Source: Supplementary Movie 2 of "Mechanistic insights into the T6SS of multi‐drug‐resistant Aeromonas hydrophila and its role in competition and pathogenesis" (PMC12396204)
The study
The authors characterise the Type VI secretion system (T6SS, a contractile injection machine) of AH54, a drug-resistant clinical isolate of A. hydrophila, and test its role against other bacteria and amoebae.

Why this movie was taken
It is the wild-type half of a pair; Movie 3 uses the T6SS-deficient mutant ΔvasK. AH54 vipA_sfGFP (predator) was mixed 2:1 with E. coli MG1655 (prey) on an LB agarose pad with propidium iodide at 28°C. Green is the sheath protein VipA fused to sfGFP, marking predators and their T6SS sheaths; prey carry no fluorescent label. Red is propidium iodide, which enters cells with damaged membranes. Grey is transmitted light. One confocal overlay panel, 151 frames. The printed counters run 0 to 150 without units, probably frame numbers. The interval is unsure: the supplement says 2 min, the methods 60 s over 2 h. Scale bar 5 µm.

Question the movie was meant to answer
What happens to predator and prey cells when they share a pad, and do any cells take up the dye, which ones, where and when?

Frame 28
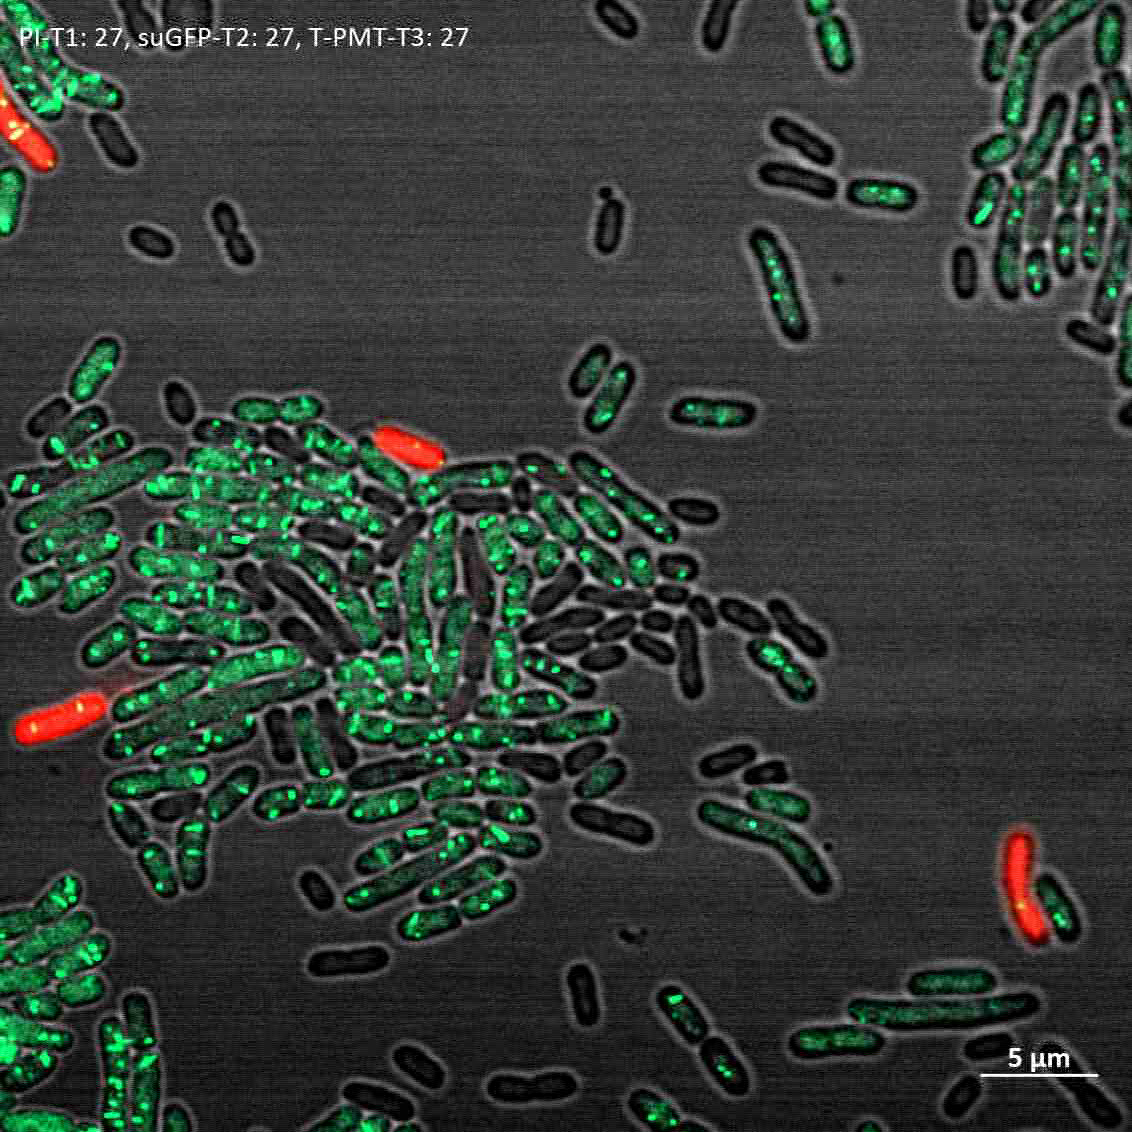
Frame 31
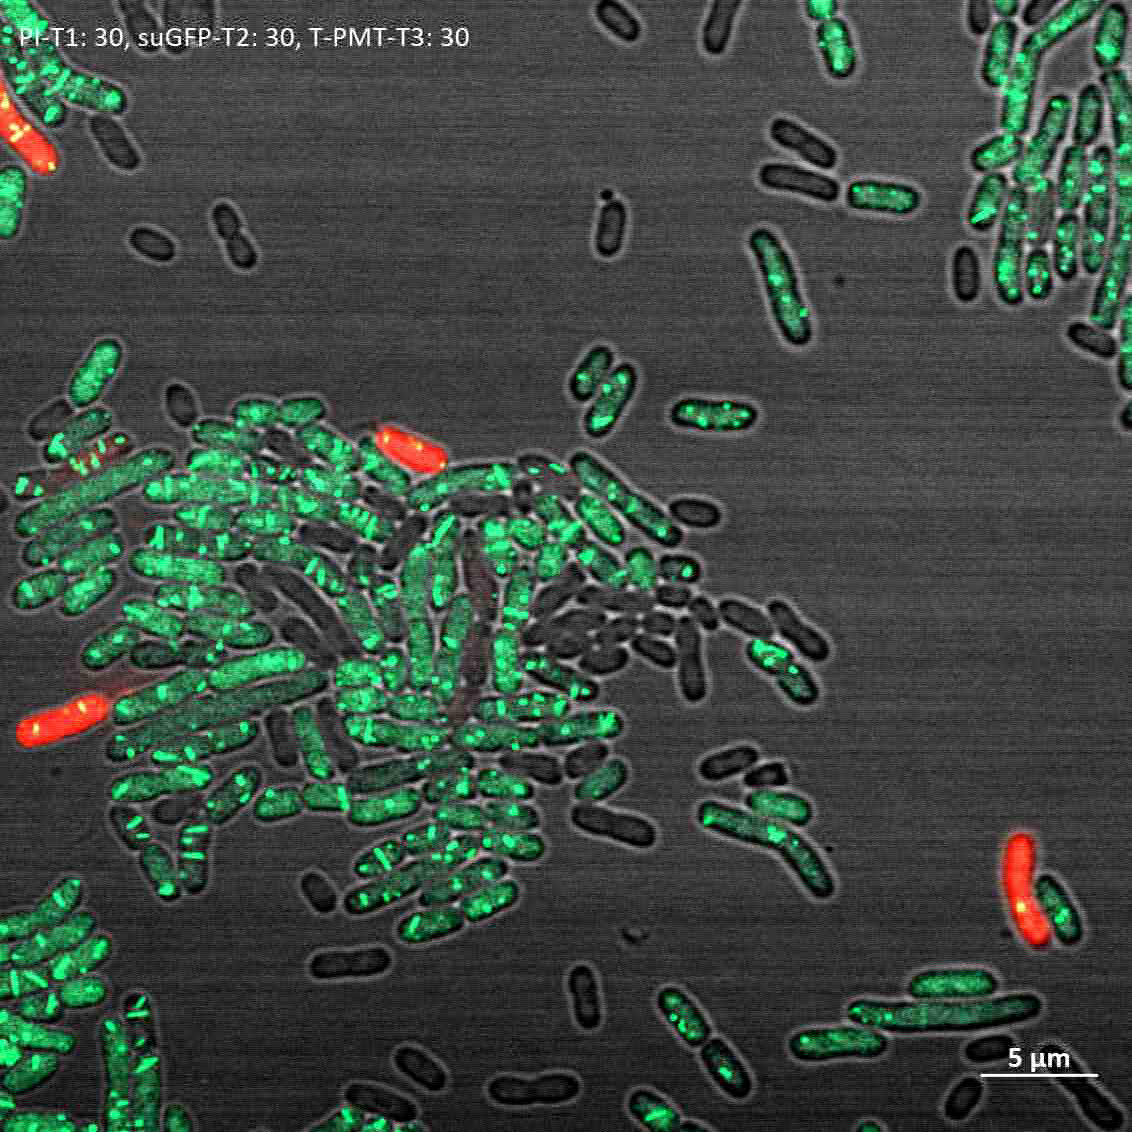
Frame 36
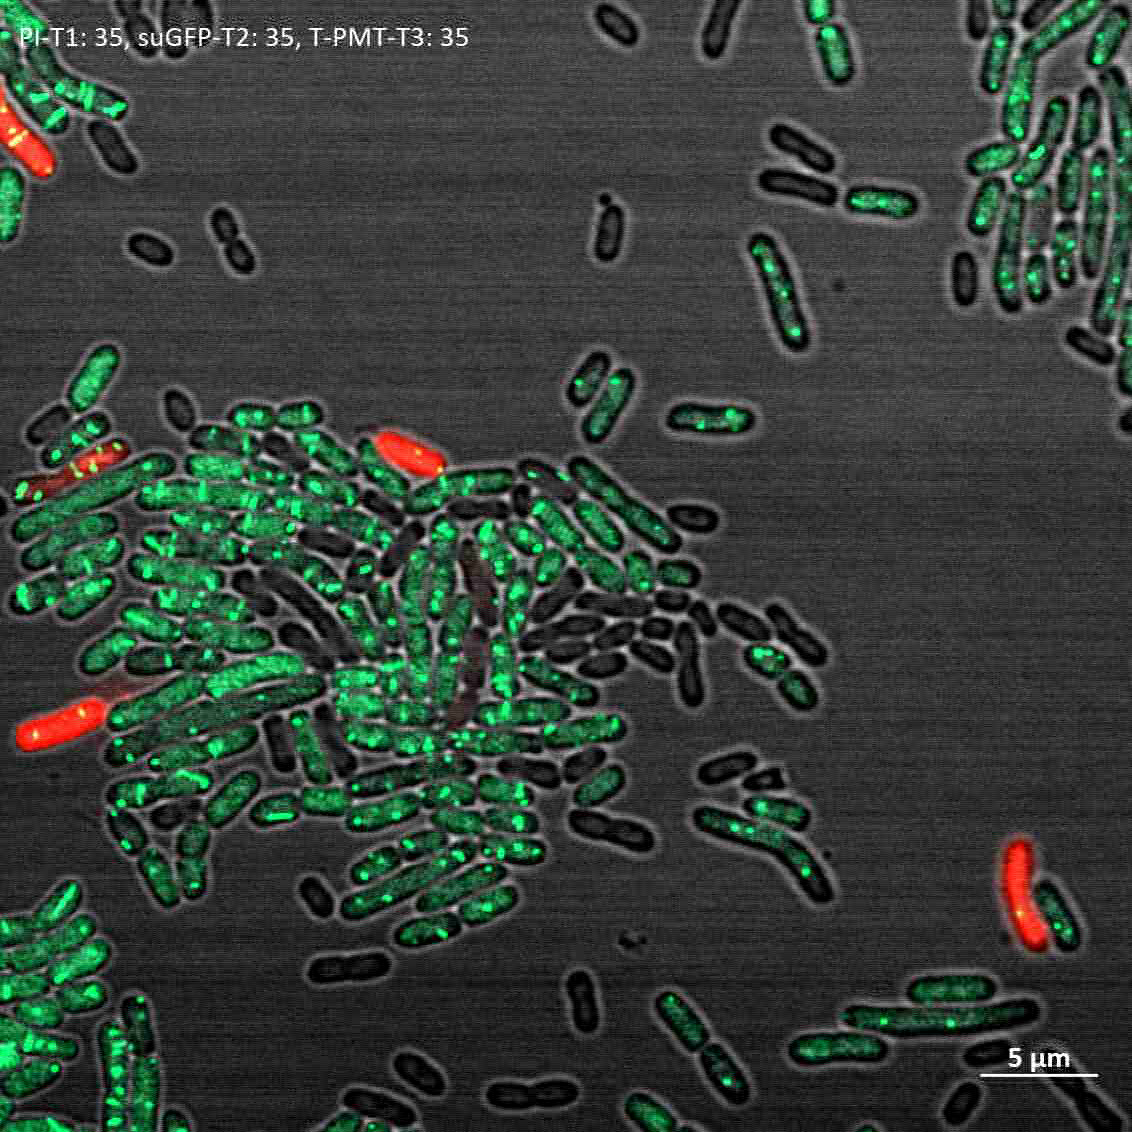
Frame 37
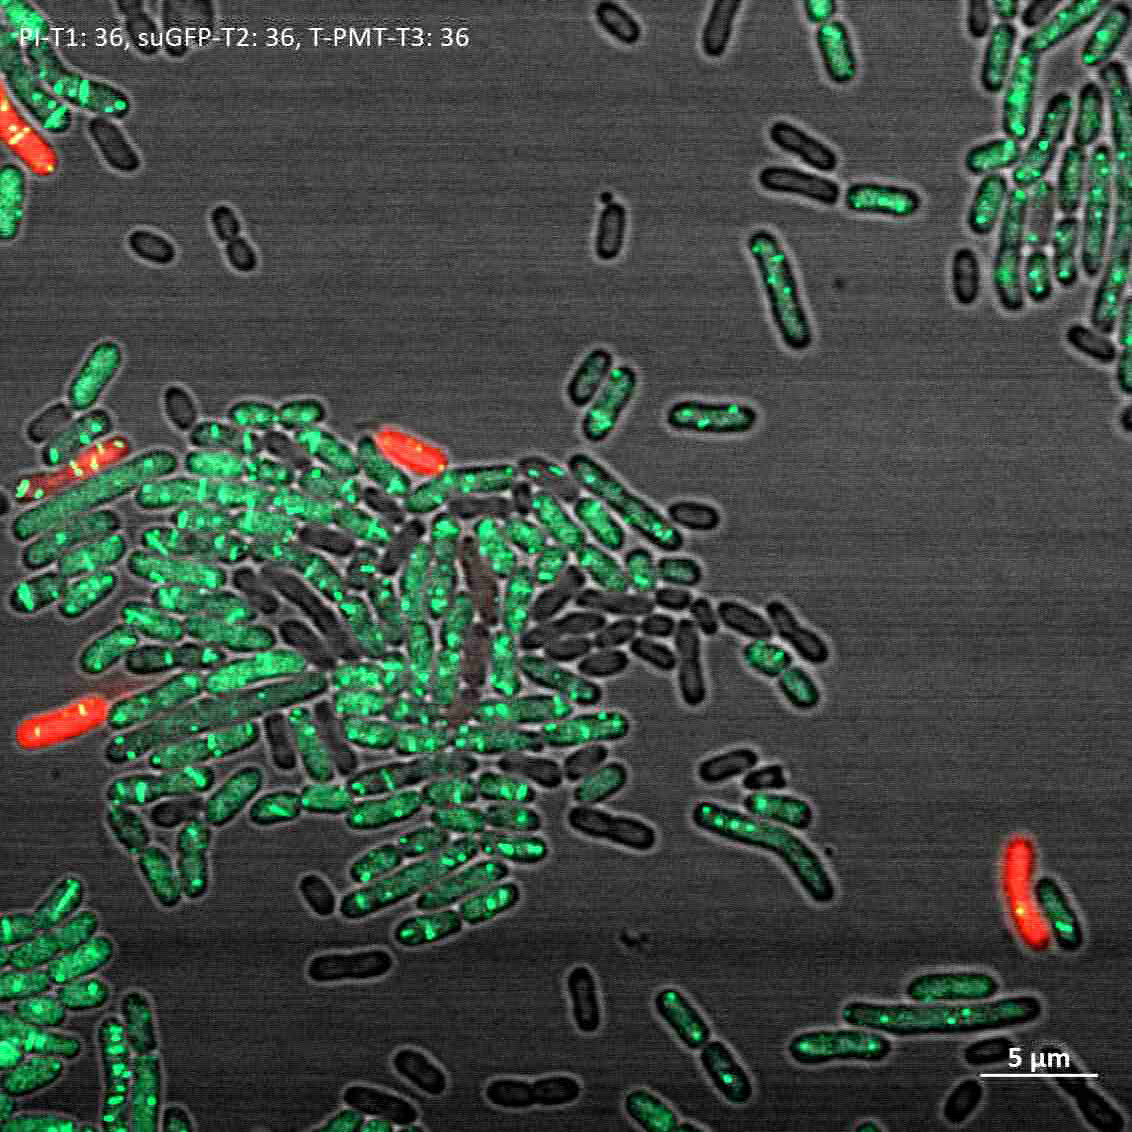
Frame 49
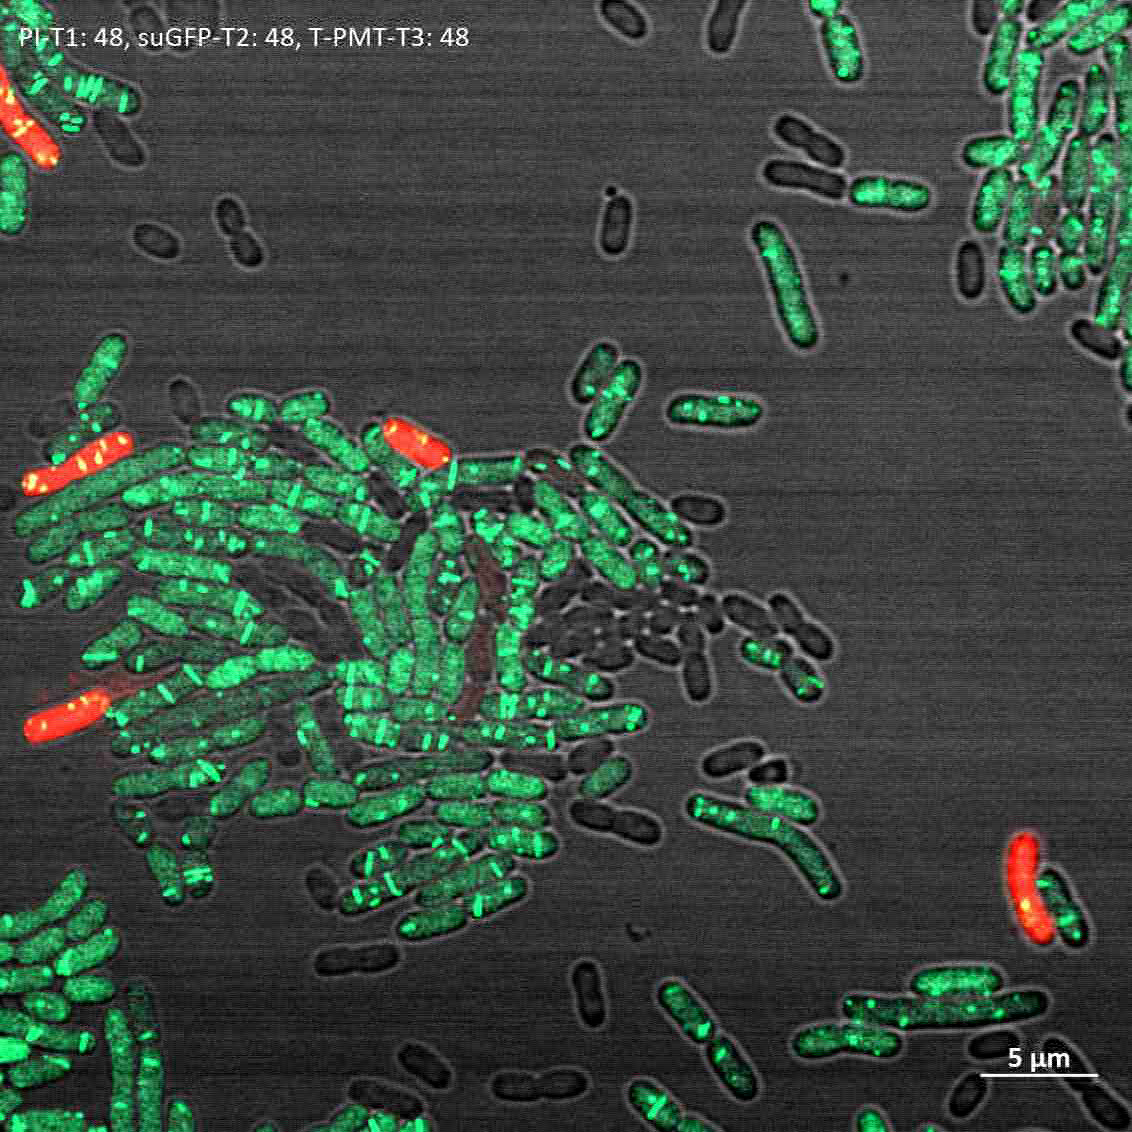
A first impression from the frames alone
A dying predator loses its diffuse VipA and stops moving its sheaths before its envelope leaks. Seen: the cell has bright, nearly stationary VipA bars over little diffuse signal by about counter 24. Propidium iodide becomes detectable from about 28 and fills the cell by about 45. Live neighbours change their sheaths throughout. Known: ClpV uses ATP to disassemble contracted sheaths in T6SSs. Inference: disassembly failed before the membrane did, so frozen sheaths could be an early sign of predator death. An abrupt lysis would instead be expected to let subunits out and dye in together. The cause of death is not shown.

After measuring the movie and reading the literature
Dying attacker dims before death dye shows
In one attacking bacterium, the fluorescent sheath protein spread through the cell vanished and the cell began to shrink about seven to eight frames before a death dye became visible, while its sheath bars only fully settled around the time the dye appeared.

What could not be tested comes first: there is no energy, ClpV or outside-GFP readout, and no raw channels. The cause of this death and the mechanism of sheath arrest are therefore open. The claims rest on 1 of 1 predator deaths followed from onset, in one compressed movie.

Seen: diffuse VipA-sfGFP in a predator at the upper left edge drops abruptly at frames 21-23 in both halves (with a weak residue in the right half to about 27), while an adjacent live neighbour does not fall. A separate registration and the raw frames show the same drop. Propidium iodide becomes visible at frames 29-30, in the right half first, and fills both halves by about 42. So the first reader's order of GFP loss before dye is right.

The bars are less clear. Their frame-to-frame similarity rises from frame 23, and the left-half bars look fixed from about 26. The right-half bars rearrange until about 30-31, and their persistence at frames 24-28 is ordinary for live cells. Full arrest thus comes at about dye onset and not clearly before it.

Trapping of subunits in undissolved sheaths predicts bars that gain signal. Instead total GFP halves and bright-bar signal falls (approximate because of saturation). The cell also shortens about 13%, most of it before visible dye. I infer an envelope breach near frame 22 with slow dye build-up, about 60% likely. Against this: PI is smaller than the protein that vanished; one prey stained within two frames on the same pad; no escaping cloud was seen; and there is no clear step in transmitted darkness. Proteolysis, quenching, or an upstream energy failure are not excluded.

As a death sign it fails here: by eye, three other predators look drained with long-lived foci or bars and show no dye to frame 150. Predators already red at frame 1 retain bars, but their order is unrecorded. Neither other movie can test the sequence.

The passages and Figure 2 of the source discuss prey death only, with prey shrinking before staining. Nearest opened work scored VipA as static or dynamic alongside lysis in V. cholerae; 10-20% shortening of dying bacteria by turgor loss is also described. What remains new is one cell's order of events: a modest case of known behaviour.

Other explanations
1. First reader: failed disassembly/energy loss traps VipA in frozen sheaths before the membrane fails (about 15%). For: dye is late; frame-to-frame bar similarity rises from frame 23; left bars fixed by about 26. Against: bars lost signal rather than gained it, total GFP halved, right bars rearrange until about 30-31, shrinkage precedes dye. Energy failure as an upstream event is not excluded; trapping in sheaths as the reason for the lost pool is what the budget contradicts. 2. Proteolysis or quenching of VipA-sfGFP in a still PI-excluding cell (about 15%). For: allows late PI and dimmer bars. Against: complete in a few frames while bars stay bright; does not itself explain shrinkage. Untested. 3. Imaging or tracking artefact (about 10%). For: overlay, chroma blocks, saturation, tracker at its limit to frame 22, pole off image. Against: two registrations and raw frames agree, neighbour stable, loss persists. Cause of death (sister attack, prey, light, spontaneous lysis) cannot be told. AGAINST USE AS A DEATH SIGN: by eye, 3 other predators (one at x about 1040, y about 290, long-lived foci frames 58-130; two sisters at x about 740, y about 650, frames 84-100) show low diffuse signal with long-lived foci or bars and no visible PI to frame 150. So of 4 drained-looking cells noticed, 1 stained. Some of their bars still shift, so they are imperfect matches.

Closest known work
NEAREST OPENED: PMC5511345 (passages opened): V. cholerae VipA-msfGFP under ampicillin, cells scored as lysed/rod/spheroplast and VipA as dynamic or static. Same: static sheath protein scored alongside lysis. Different: population score, other species, no order of GFP loss, freezing and dye in one cell in the passages read. PMC6737244 (passages opened): dying bacteria shorten 10-20%, attributed to osmolyte leakage and turgor loss, with SYTOX signal. Same: shortening here is about 13%. Different: peptide agent, other dye, no sheaths. PMC12396204 (source, opened): prey shrink before PI; here it is a predator. PMC4239648, PMC5048182 (search openings only): ClpV recycles contracted sheath; no death imaging seen there. PMC5481754 (opening only): ClpB needed for sheath disassembly in Francisella. PMC5007472 (opening only): time-resolved PI, no T6SS. LEFT AS NEW: only the single-cell order, soluble VipA loss and shrinkage, then full bar arrest at about dye onset, in one A. hydrophila predator.

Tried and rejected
First registration hit its limits and lost the cell after frame 48; replaced by constrained tracking, itself at its vertical limit through frame 22. One live neighbour as freezing control was uninformative because a bright cluster dominated; replaced by 40 live windows. First length measurement failed after frame 30; corrected in a check. Automatic PI traces N and W lost their targets, and E and C follow the same cell or site, so they count as one. Persistent-foci search in Movie 1 returned zero, but the movie drifts and the search was never shown to find a positive, so it is not evidence. The 3 drained-looking PI-negative cells were judged by eye, not measured. Literature searches found no report of this exact order, which is not proof of absence.

